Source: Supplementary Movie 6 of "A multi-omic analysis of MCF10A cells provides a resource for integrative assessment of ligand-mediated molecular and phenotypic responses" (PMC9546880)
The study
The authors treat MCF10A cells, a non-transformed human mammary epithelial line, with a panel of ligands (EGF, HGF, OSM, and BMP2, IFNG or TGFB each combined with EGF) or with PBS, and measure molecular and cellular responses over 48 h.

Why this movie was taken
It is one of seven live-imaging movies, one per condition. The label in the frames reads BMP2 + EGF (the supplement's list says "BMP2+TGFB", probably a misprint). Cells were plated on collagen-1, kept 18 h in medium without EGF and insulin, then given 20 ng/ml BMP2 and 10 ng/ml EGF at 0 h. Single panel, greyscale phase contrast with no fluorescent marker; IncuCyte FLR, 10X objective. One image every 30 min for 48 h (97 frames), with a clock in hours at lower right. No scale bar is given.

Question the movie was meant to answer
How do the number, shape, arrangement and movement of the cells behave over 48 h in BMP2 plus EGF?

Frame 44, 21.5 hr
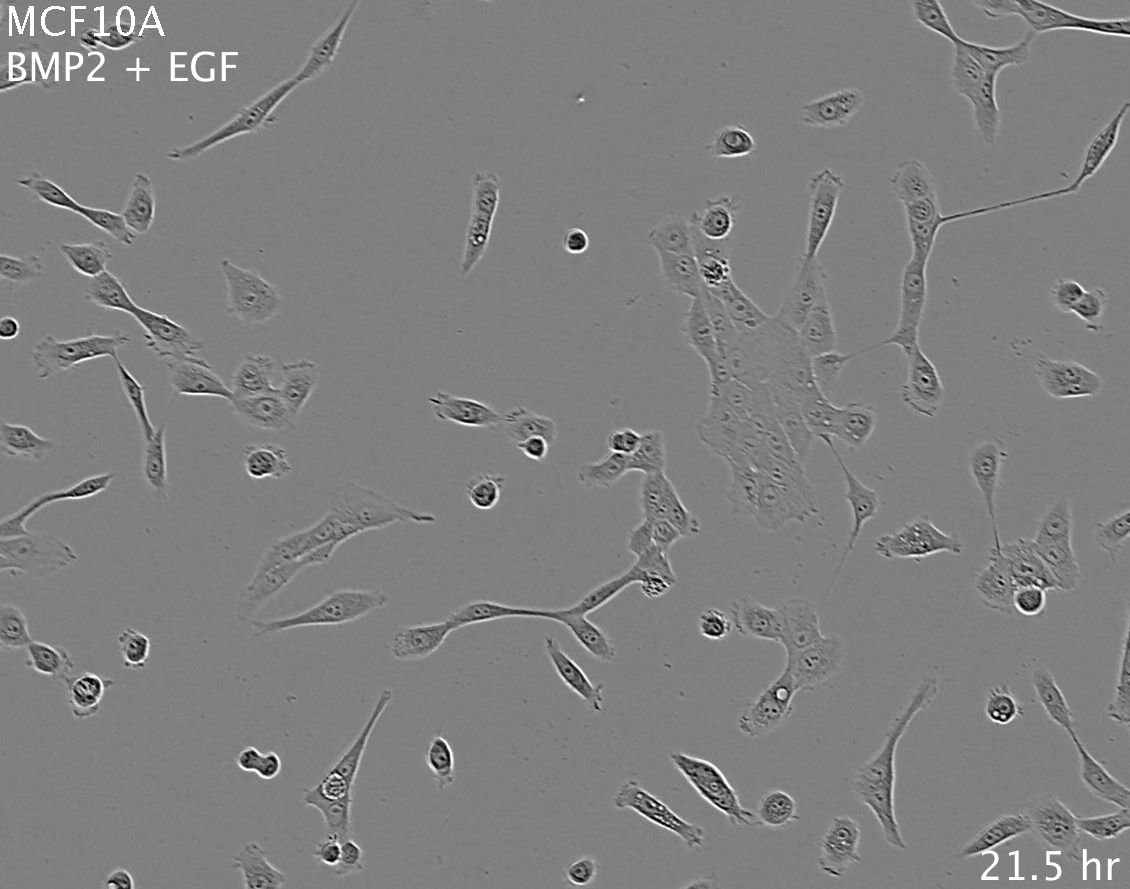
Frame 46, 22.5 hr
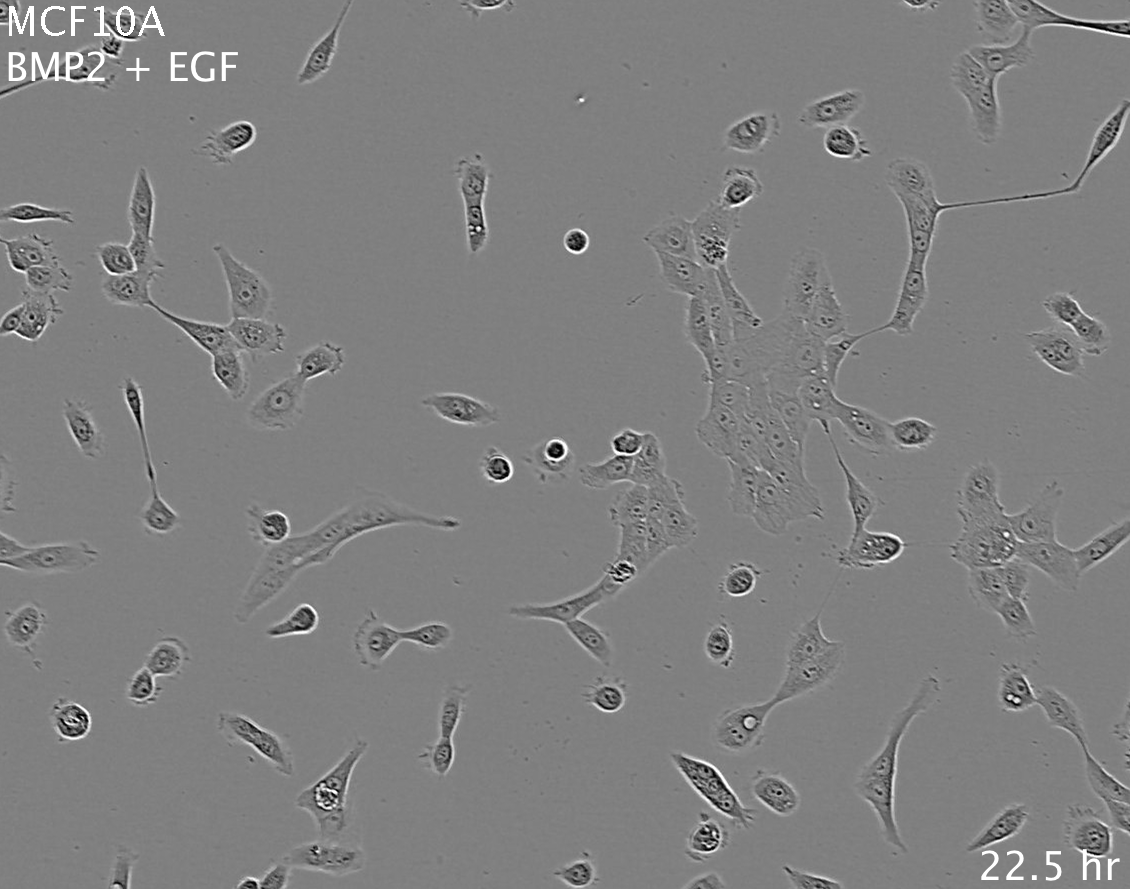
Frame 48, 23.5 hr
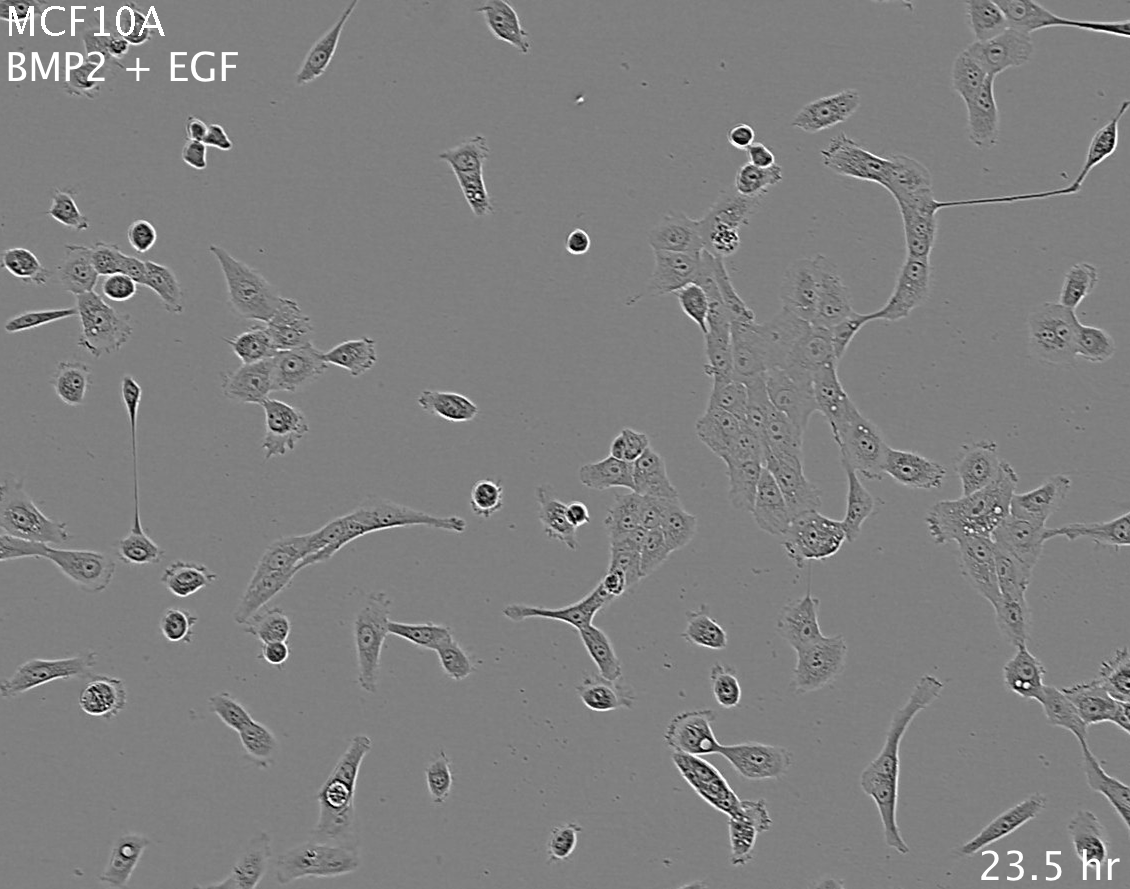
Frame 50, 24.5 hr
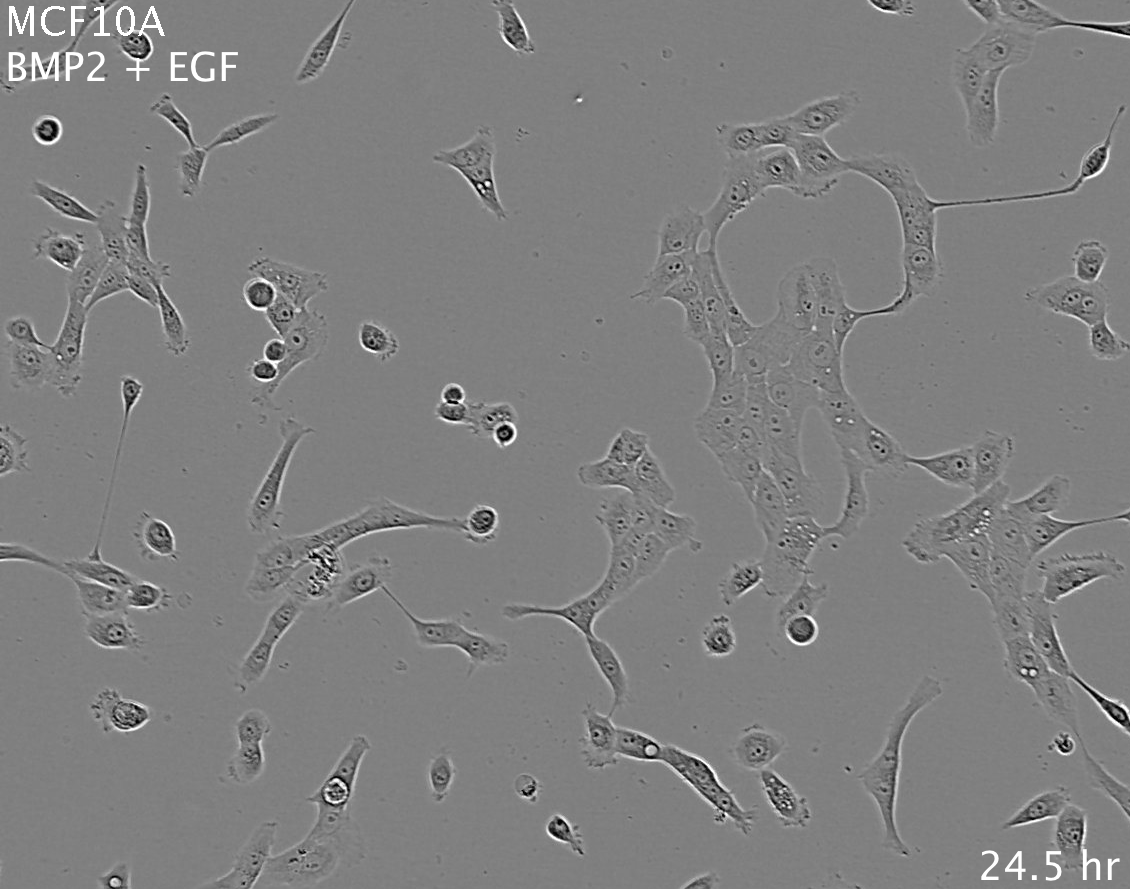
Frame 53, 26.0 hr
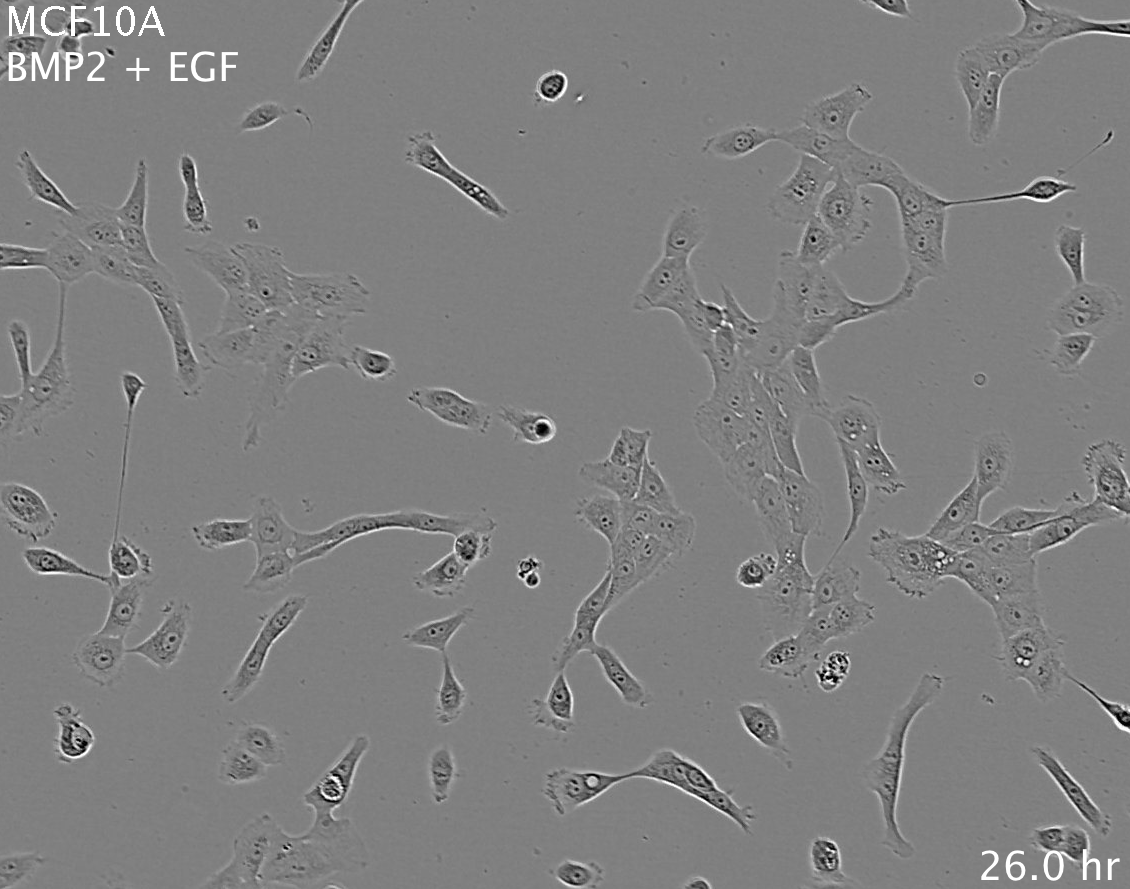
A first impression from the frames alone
One rounded cell replaced by three bodies that spread and survive for hours. Frames: one round cell is followed by three small, touching bodies at 23.5 h. At 24.5 h they are elongated and still joined at one point; by 26 h one has left and two remain joined. Inference: a tripolar mitosis with three adherent daughters, which would be unusual in a non-transformed line because such daughters are often aneuploid and short-lived. The alternative is a normal division plus an arriving neighbour, which 30 min sampling could miss.

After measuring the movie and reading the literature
One breast cell divides into three living daughters
In one event, a single human breast cell rounded up and was replaced within 30 minutes by three spreading cells, most likely by splitting three ways; this is an already documented habit of this cell line, reported in about 1-2% of divisions.

One cell, in one event, was replaced by three. What cannot be shown should come first: there is no DNA or spindle marker and no image between 23.0 and 23.5 h, so a three-pole spindle is inferred, and daughter ploidy is untested.

What is seen is clear. A flat, isolated MCF10A cell with one visible nucleus rounded up at 22.5-23.0 h and, in the next image, had become three touching bodies. Half an hour later all three were spreading from a single shared point, at angles of 93, 123 and 144 degrees; at 24.5 h their tails still met. One daughter had let go by 25.0 h, earlier than the first reader wrote.

The serious rival is a normal division plus a floating cell that landed. No loose cell lay within 60 px beforehand, but three round bodies did appear far from any cell during the movie, two of them around this time, and one of our three bodies was small and slightly out of focus at first. A floater would still have had to touch both daughters, flatten at once and share their junction, so I give it about 5%. Fragmentation is excluded: the lone daughter stayed nucleated and motile for at least 8 h, and the other two kept nuclei for about 7 h before being lost in a crowd.

Some measurements do not help. Daughter area relative to the mother was high but within the range of two-way divisions, the mother was of ordinary size (6 of 13 mothers were no larger), and the split was quick, whereas multipolar mitoses in other lines are reported as prolonged. Two daughters drew together again and their tether thickened from 5 to 17.5 px; re-fusion is possible but unproven.

Screens of this movie and five others found no second clear case, against about 60 flagged two-way events here, some false. That is too few to say anything about BMP2.

The source paper does not mention three-way division in the passages, Figs 1-2 or supplementary text examined. But it is in print for this line: undrugged MCF10A cells undergo multipolar, mostly tripolar, division at about 1-2%, and 99.4% of tripolar cells survive beyond 24 h or to the next mitosis (PMC13325660). One case among dozens is what that rate predicts. The first reader was probably right about tripolar division, but survival of the daughters is not unusual here. Nothing new is left beyond one unmarked example of a known background event.

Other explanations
1. Normal division plus a floating cell that landed (about 5%). For: 3 round bodies appeared >30 px from any cell in this movie, two at frame 49, one about 125 px from the event; the NW body is slightly out of focus at frame 48. Against: it would have had to land touching both daughters within one interval, be spread by the next frame and share their junction.
2. Cell-in-cell release or hidden second cell (<1%): mother flat, one nucleus, no vacuole.
3. Apoptotic fragmentation (<1%): all bodies spread and migrate.
4. Two successive divisions or a splice (<1%): too fast; no registration jump.
Within the tripolar reading, two daughters may have re-fused to a binucleate cell (about 40%). For: tether widened from 5 to 17.5 px, no visible border with two nuclei in one strip. Against: width fell again to 14.5 px, and borders between touching cells are often invisible here. Test needed: membrane marker; not available.
BMP2 as cause (about 3%): no test possible with 1 event.

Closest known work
PMC13325660 (opened at passages; CIN-seq, 2026), nearest: same line (MCF10A), drug-free multipolar, mostly tripolar, mitosis at ~1-2%, 99.4% survival for >24 h or to the next mitosis, cytokinesis failure giving polyploid cells. Same phenomenon; it uses nuclear dye and large-scale screening, with no BMP2 seen in the passages read. Left as new: nothing beyond one unmarked example in BMP2+EGF.
PMC10936824 (opened at passages): MCF10A control spindles mostly normal (94% two centrioles at each pole); compression gives multipolar anaphases. Differs: induced.
PMC5748979 (opened at passages): MCF10A clusters extra centrosomes poorly. Differs: drug-induced tetraploids.
PMC3208627 (opened at passages): multipolar mitosis of tetraploid cells, most daughters said to die. Differs: other lines.
PMC2289843 (opened at passages): multipolar mitoses in WiT49, SW480, HEK293, prolonged metaphase. Differs: cancer/transformed lines.
PMC6721694 (abstract only): heat-induced multipolar division in cancer lines.

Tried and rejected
Strict round-mother screen: 11 two-way and 1 three-way in main (the event); its one other three-way hit (TGFB+EGF frame 64) proved a normal pair beside a vacuolated neighbour. Loose screen: 60 pair events in main, 111 EGF, 52 HGF, 38 OSM, 34 TGFB+EGF, 1 PBS; sampled hits in main and EGF were mostly divisions but included vacuolated cells, caption text and debris. The strict screen misses most divisions, so neither gives a true rate. Doubled-mother hypothesis not supported. Area sum/mother ratio does not discriminate three-way from two-way. Ligand effect: numbers far too small. Re-fusion of two daughters unresolved. Searches for BMP and multipolar division found no link.

